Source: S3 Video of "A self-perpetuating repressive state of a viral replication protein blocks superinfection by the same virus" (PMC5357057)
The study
The authors use agro-infiltration to deliver TCV replicons and viral proteins into Nicotiana benthamiana leaf cells, and ask how a virus already in a cell excludes the same virus. They focus on p28, a TCV replication protein.

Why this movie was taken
It is a live companion to a still confocal image (Fig 5B, panel 6), and one of two such movies. Leaf cells received G11-p28 (p28 with a small GFP fragment at its N-terminus), G1-10 (the rest of GFP), the replicon TCV_sg2R, which encodes untagged wild-type p28 and mCherry, and p19, which suppresses RNA silencing. Green is GFP rebuilt when G11-p28 meets G1-10, so it reports where G11-p28 is. Red is mCherry, made only if the replicon replicates; it is not fused to p28. Single merged confocal view. Frame interval, total duration, time after infiltration and scale are not stated for this movie.

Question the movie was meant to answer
How is the green signal distributed in these cells, and does its distribution change over time?

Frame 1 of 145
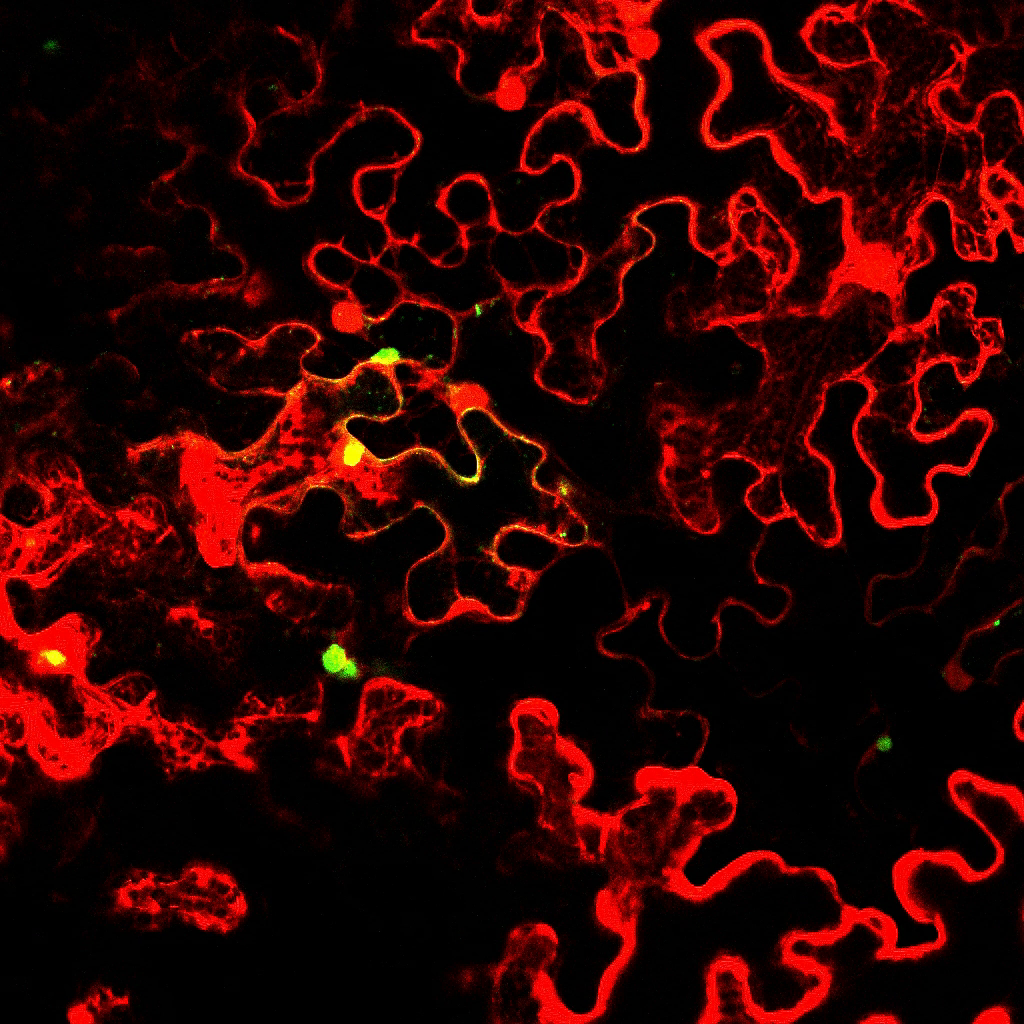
These are leaf epidermal pavement cells of *Nicotiana benthamiana*, whose jigsaw-shaped outlines are traced by a thin layer of cytoplasm pressed against the wall by a large central vacuole. In many of them the replicon has already been copied by the viral replication proteins, p28 and its readthrough product p88 (PMC7150753), because mCherry fills the cortical cytoplasm, the strands and several rounded bodies that are probably nuclei. mCherry levels differ greatly between cells, probably reflecting uneven DNA delivery and replication.

GFP reports G11-p28 only where G1-10 is also present, and it is far more restricted. It is concentrated in a few compact bodies, some embedded in mCherry-rich cytoplasm and one two-lobed body with little mCherry around it. A weaker signal follows the cortical cytoplasm, strongest in what looks like one large, deeply lobed central cell and fainter in several others, including some with bright mCherry; small specks lie nearby. So G11-p28 is mostly condensed but partly spread out. The bodies could be p28 assemblies, p28 clustered on membranes or, for some, nuclei; this view cannot decide, and intense mCherry could mask faint GFP in the merge.

The untagged p28 made by the replicon is invisible here. The movie asks whether the G11-p28 bodies persist, move or exchange material with the diffuse pool.

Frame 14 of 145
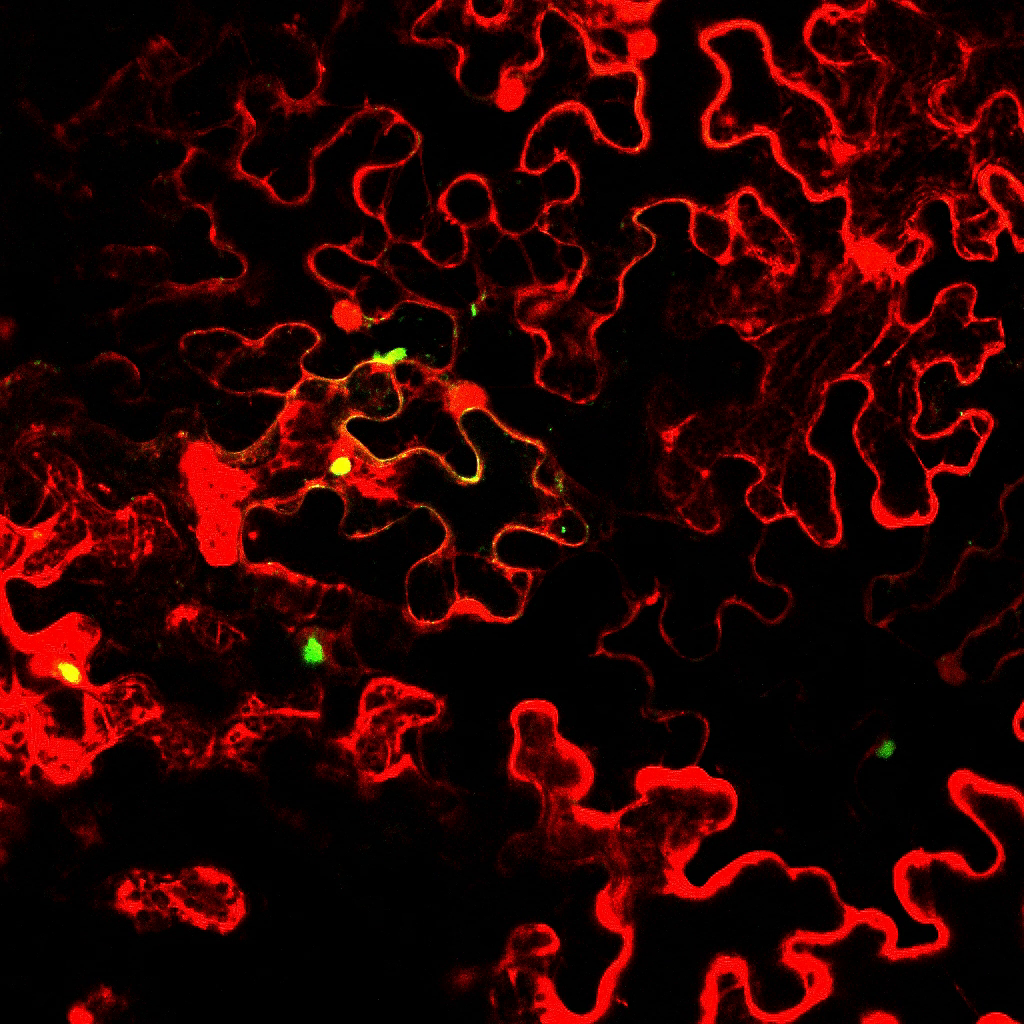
The G11-p28 bodies are being carried about inside living cells without dispersing. The body in the mCherry-rich central cytoplasm, the one in the brightly labelled cell to its left, and the formerly two-lobed body move in different directions while the cell outlines and several presumed nuclei stay put, so this is not tissue drift. The central body moves less in the second step than in the first, but the movie holds each image for about twelve frames, so only three real time points are seen and speeds or pauses between them are unknown. Meanwhile the mCherry-marked strands rearranged. This suggests actin–myosin-driven cytoplasmic streaming. Actin is not labelled here, but in these leaf cells streaming is driven by myosin XI, and even inert protein inclusion bodies ride the flow and wait in still cytoplasm between flow routes (PMC4591342).

The bodies also change form: the one on the border of the central cell became more elongated, and the two-lobed one lost its smaller lobe from view and shrank. That lobe may have fused with its neighbour, or it may have left the optical section. The weak cortical GFP persists, somewhat dimmer, so condensed and spread G11-p28 still coexist, with no sign that one is turning into the other.

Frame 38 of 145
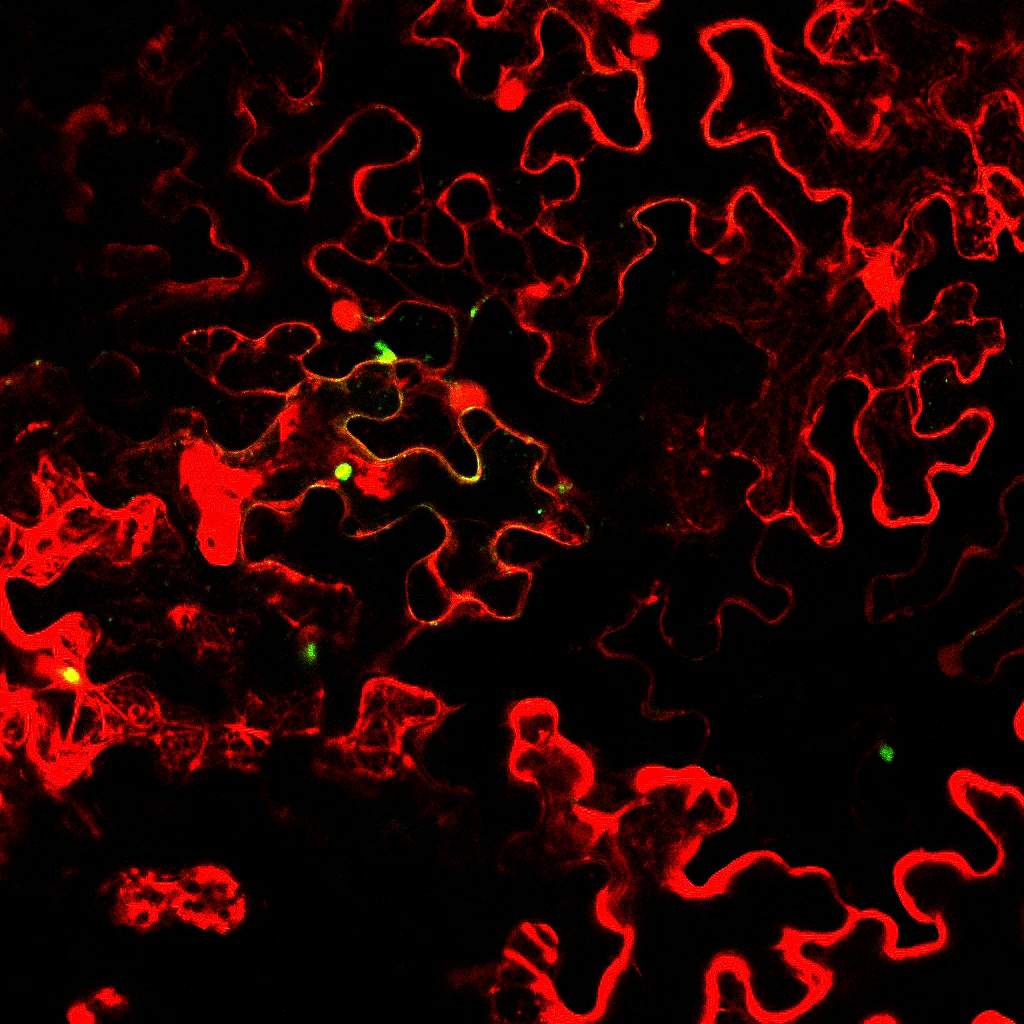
The G11-p28 bodies remain condensed while the cytoplasm around them keeps flowing. The central body has barely moved and has become rounder, while the mCherry-rich cytoplasm around it has thinned. Its own mCherry overlap drops sharply, then partly returns, without the body dispersing, so it holds together independently of the soluble cytoplasm. Free mCherry normally enters nuclei, and the presumed nuclei here keep theirs, so a nucleus is less likely and a p28 assembly, perhaps membrane-associated, is favoured. A small change in depth could also alter the overlap.

The body on the border of the central cell rounds up and then becomes hooked, so it may be a deformable cluster of smaller units, or a rigid one turning through the optical section. The formerly two-lobed body shrinks steadily and also dims; leaving focus is likelier than dissolving, since no diffuse GFP appears nearby. In the brightly labelled cell, mCherry strands now radiate from near its nearly stationary body, consistent with continued streaming. Cortical GFP persists but is slightly weaker, as is mCherry in the same cytoplasm, so this dimming says nothing specific about G11-p28.

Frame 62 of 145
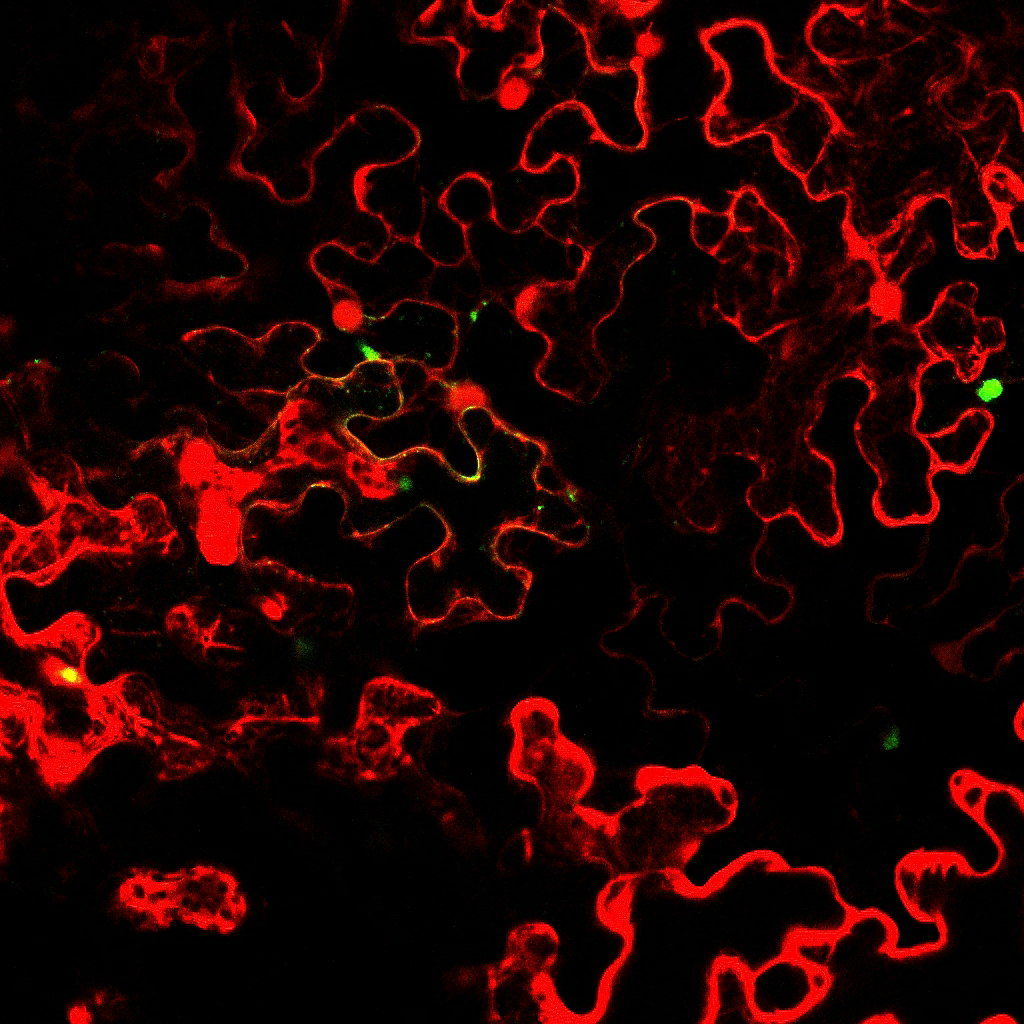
The G11-p28 bodies are still being transported, and the central body's long pause has ended. It gives way to a faint, blurred spot slightly ahead of its old place, then to a dim body at the far edge of the same mCherry-rich patch. These lie along one line, so the simplest reading is one body that dips out of focus as it starts to move through its cell, though its identity is not certain. Nearby cortical GFP does not rise, which argues against dissolution. That patch has meanwhile partly refilled with mCherry around dark gaps, probably organelles or vacuole that exclude it.

Near the right-hand cells, two bright bodies enter at the edge of the view, already compact and touching, and then overlap in one lobed mass. Arrival from outside the view is likelier than assembly there, and contact, overlap and fusion cannot be told apart. The isolated body in the mCherry-poor area fades while displaced along its thin cytoplasmic strand and then partly recovers near its old place, which supports focus changes over dissolution. Another below the central cell only fades.

By contrast, the body in the brightly labelled cell stays almost still while strands around it rearrange, so streaming does not move every body equally. Cortical GFP persists, dimming in step with mCherry.

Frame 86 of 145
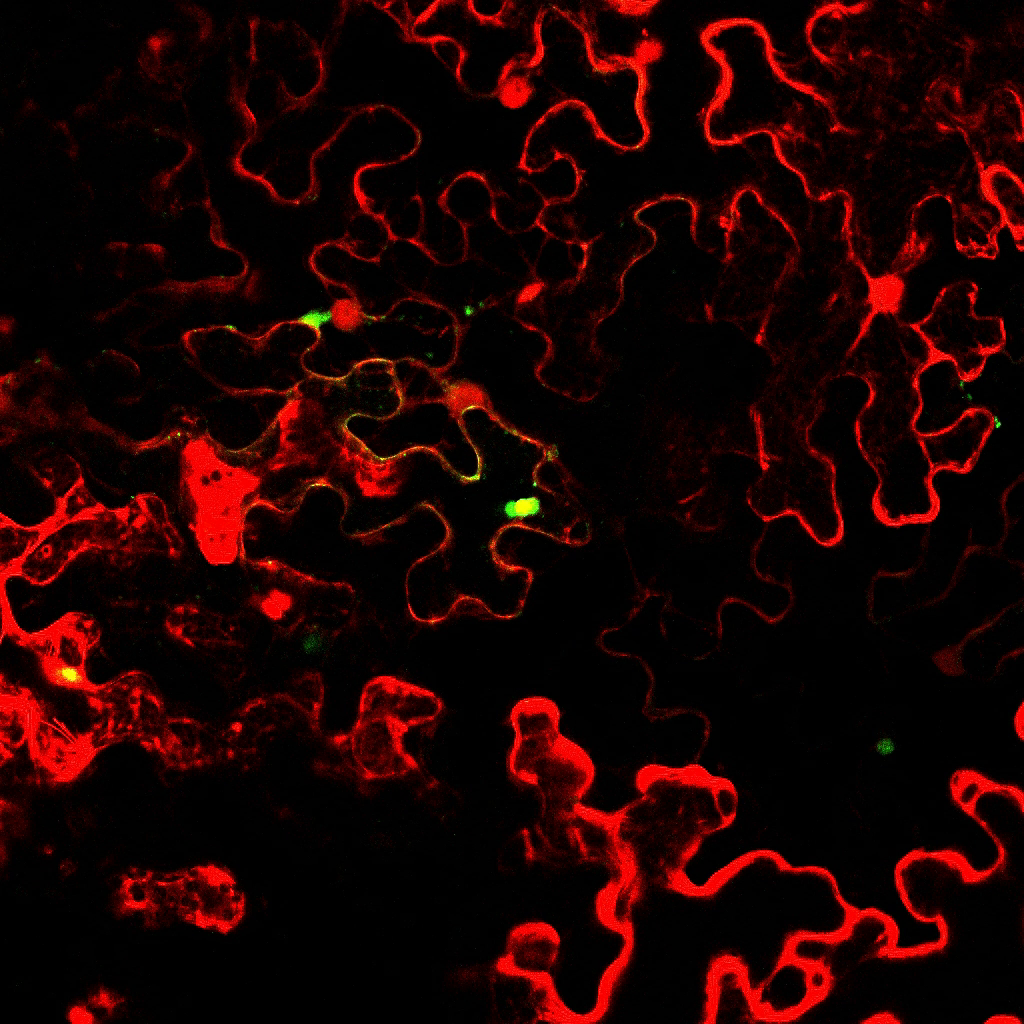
The G11-p28 bodies travel as compact cargo, each on its own schedule. From the edge of the central mCherry-rich patch, the body seen there, or a group arriving with it, crosses the dark interior of what looks like the same large cell, along a line that continues its earlier path: first a bright unit followed by a fainter one and a third barely visible, then three overlapping units in a row. No wall lies across that path, so this is transport within a cell, not between cells. Cortical GFP falls only in step with mCherry, so entry into focus and clustering of ready-made units are likelier than recruitment from the diffuse pool. mCherry overlap changes from weak to strong as the group moves, so overlap depends on depth and surrounding cytoplasm and is weak evidence about what a body is.

The body on the border of the central cell disappears from its old place, and a stretched body appears on the other side of a stationary presumed nucleus, then stays next to it. This is probably the same body after a large displacement, unseen between images. GFP bodies and this nucleus are separate structures.

Near the right-hand cells, the lobed mass becomes one round body with a faint shadow beside it, then disappears, leaving specks nearby. Departure from view is likelier than breakup, but the specks keep breakup possible. The faint body below the central cell briefly brightens, which favours depth changes there too. The brightly labelled cell's body remains nearly still.

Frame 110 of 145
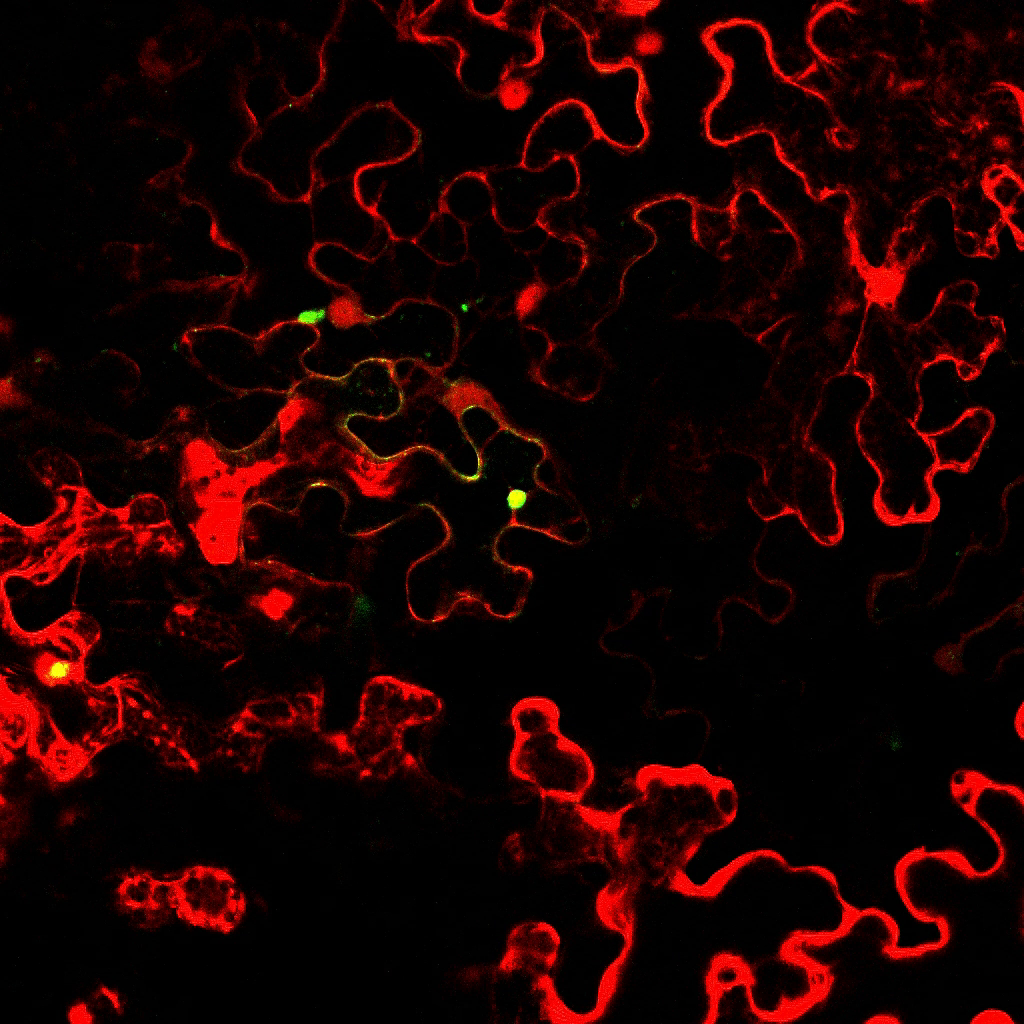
The G11-p28 units that had clustered inside the central cell now appear as one compact body. They form a single oval and then a rounder, smaller spot that overlaps mCherry almost throughout. Visible area and total GFP drop by nearly half, leaving about what one unit would give. Fusion alone should conserve material, so at least part of the cluster has probably turned behind the visible unit or left the optical section. A thin mCherry strand now links the body to the cortex, so it probably sits in cytoplasm suspended across the vacuole.

The faint body below the central cell barely moves at first, then lies clearly nearer that cell while staying dim and blurred. A blurred outline suggests it is out of focus rather than dissolving. The isolated body in the mCherry-poor area nearly vanishes, and the right-hand specks are lost.

By contrast, the body beside the presumed nucleus stays put, changing only its lobes, and the one in the brightly labelled cell shifts slightly within a rounded mCherry mass. The mCherry-rich cytoplasm keeps flowing. Cortical GFP persists and keeps its proportion to mCherry, so no net exchange with the bodies is evident.

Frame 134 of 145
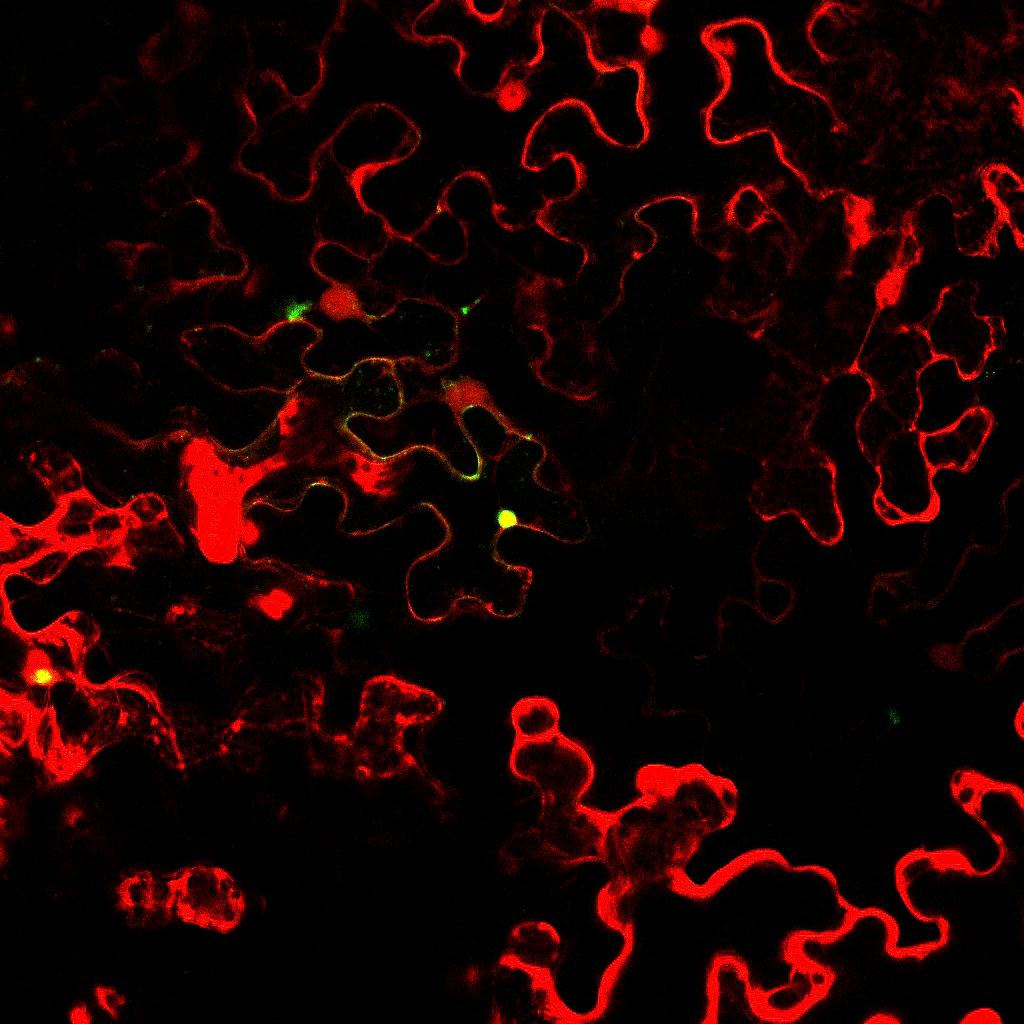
The largest visible G11-p28 body is carried toward the cell cortex as intact cargo. It moves in two similar steps to where the thin mCherry strand met the cortical layer, and the gap closes while the body stays round and mCherry-rich. A second strand now runs from it toward the opposite cortex. This supports my suggestion that it sat in a cytoplasmic strand; streaming or strand shortening could have moved it. A faint, blurred GFP spot shows behind it partway through, so another unit may still lie out of focus, and fusion is not established.

The body beside the presumed nucleus first compacts against it, then moves away with a ragged, dimmer outline. The nucleus dims and broadens as well, so tilting or moving out of focus is likelier than loosening. In the brightly labelled cell, the body and its rounded mCherry mass shift together early, then the body ends nearer the mass's edge. The isolated body dims, then partly reappears slightly displaced, again favouring depth changes over dissolution.

Elsewhere, the mCherry-rich mass among the right-hand cells separates into two, so cytoplasm is still flowing. Cortical GFP persists; it has faded to about half its starting level, but so has mCherry beside it, so bleaching or a focus change explains this better than uptake by the bodies.

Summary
N. benthamiana* epidermal cells copy the replicon to very different extents, shown by uneven mCherry. Where G1-10 is available, G11-p28 is seen as a few compact bodies plus a weak cortical pool, strongest in one large central cell and fainter in several others. The frame interval is unstated, and the 145 frames hold only 13 different images, most shown for 12 frames, so speeds and pauses are known only coarsely. Both forms are present by frame 1 and persist to frame 134. The bodies are moved unevenly, probably by cytoplasmic streaming, since mCherry strands rearrange while cell outlines stay put; inert inclusion bodies in this species also ride the stream (PMC4591342).

The first central body shifts before frame 14, barely moves through 38 and is only a faint spot by 50. A body on the same line, probably the same one with companions, crosses the interior of its cell (62 to 86), appears as one round body by 110, and reaches the cortex by 134. The body on the central cell's border apparently passes a presumed nucleus (62 to 74) and changes shape, whereas the one in the brightly labelled cell shifts only slightly. Other bodies fade, disappear or reappear, mostly suggesting changes in depth.

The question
The movie answers this partly. It shows clearly that G11-p28 is mainly condensed, with a weaker cortical component (frames 1, 38, 62, 110 and 134). Its distribution changes in position and shape: bodies move, apparently cluster (62 to 86), and move again (110 to 134). In the central cell, cortical GFP falls by about half over the movie, but mCherry there falls equally, so bleaching or focus change is the likelier cause. No net shift between condensed and cortical signal is evident, although the brightest bodies are saturated and balanced exchange would go unseen. A single optical section cannot reliably separate dissolution from loss of focus, and strong mCherry may mask weak GFP. The movie does not show assembly, p28 without replicon, the untagged p28, or how exclusion works.

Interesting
1. Several G11-p28 units travel together and then look like one rounder body (frames 86 to 134). Its area and GFP total drop by nearly half, and a faint second unit shows at 122, so overlap or loss of focus is likelier than full fusion. Confidence is moderate for clustering, low for fusion. Fast z-stacks would test fusion; photobleaching half a body would test internal mixing.

2. The bodies differ in mobility: one stays within an mCherry-rich mass while others travel farther. They might be tethered to membranes or the cytoskeleton to different degrees, or local streaming may differ. The difference is fairly certain, its cause is not. Actin and membrane markers, tracking and latrunculin B would help.

3. Diffuse GFP does not follow mCherry: some very bright mCherry cells have almost no GFP, while similarly bright ones elsewhere have weak cortical GFP and the strongest cortical GFP lies in the central cell. Uneven delivery of G11-p28 or G1-10 is the simplest cause. An effect of p28 on replication is possible, but this movie gives no consistent sign of it. Confidence is low. Separate channels, a constitutive delivery marker and per-cell RNA measurements, with and without G11-p28, would test it.

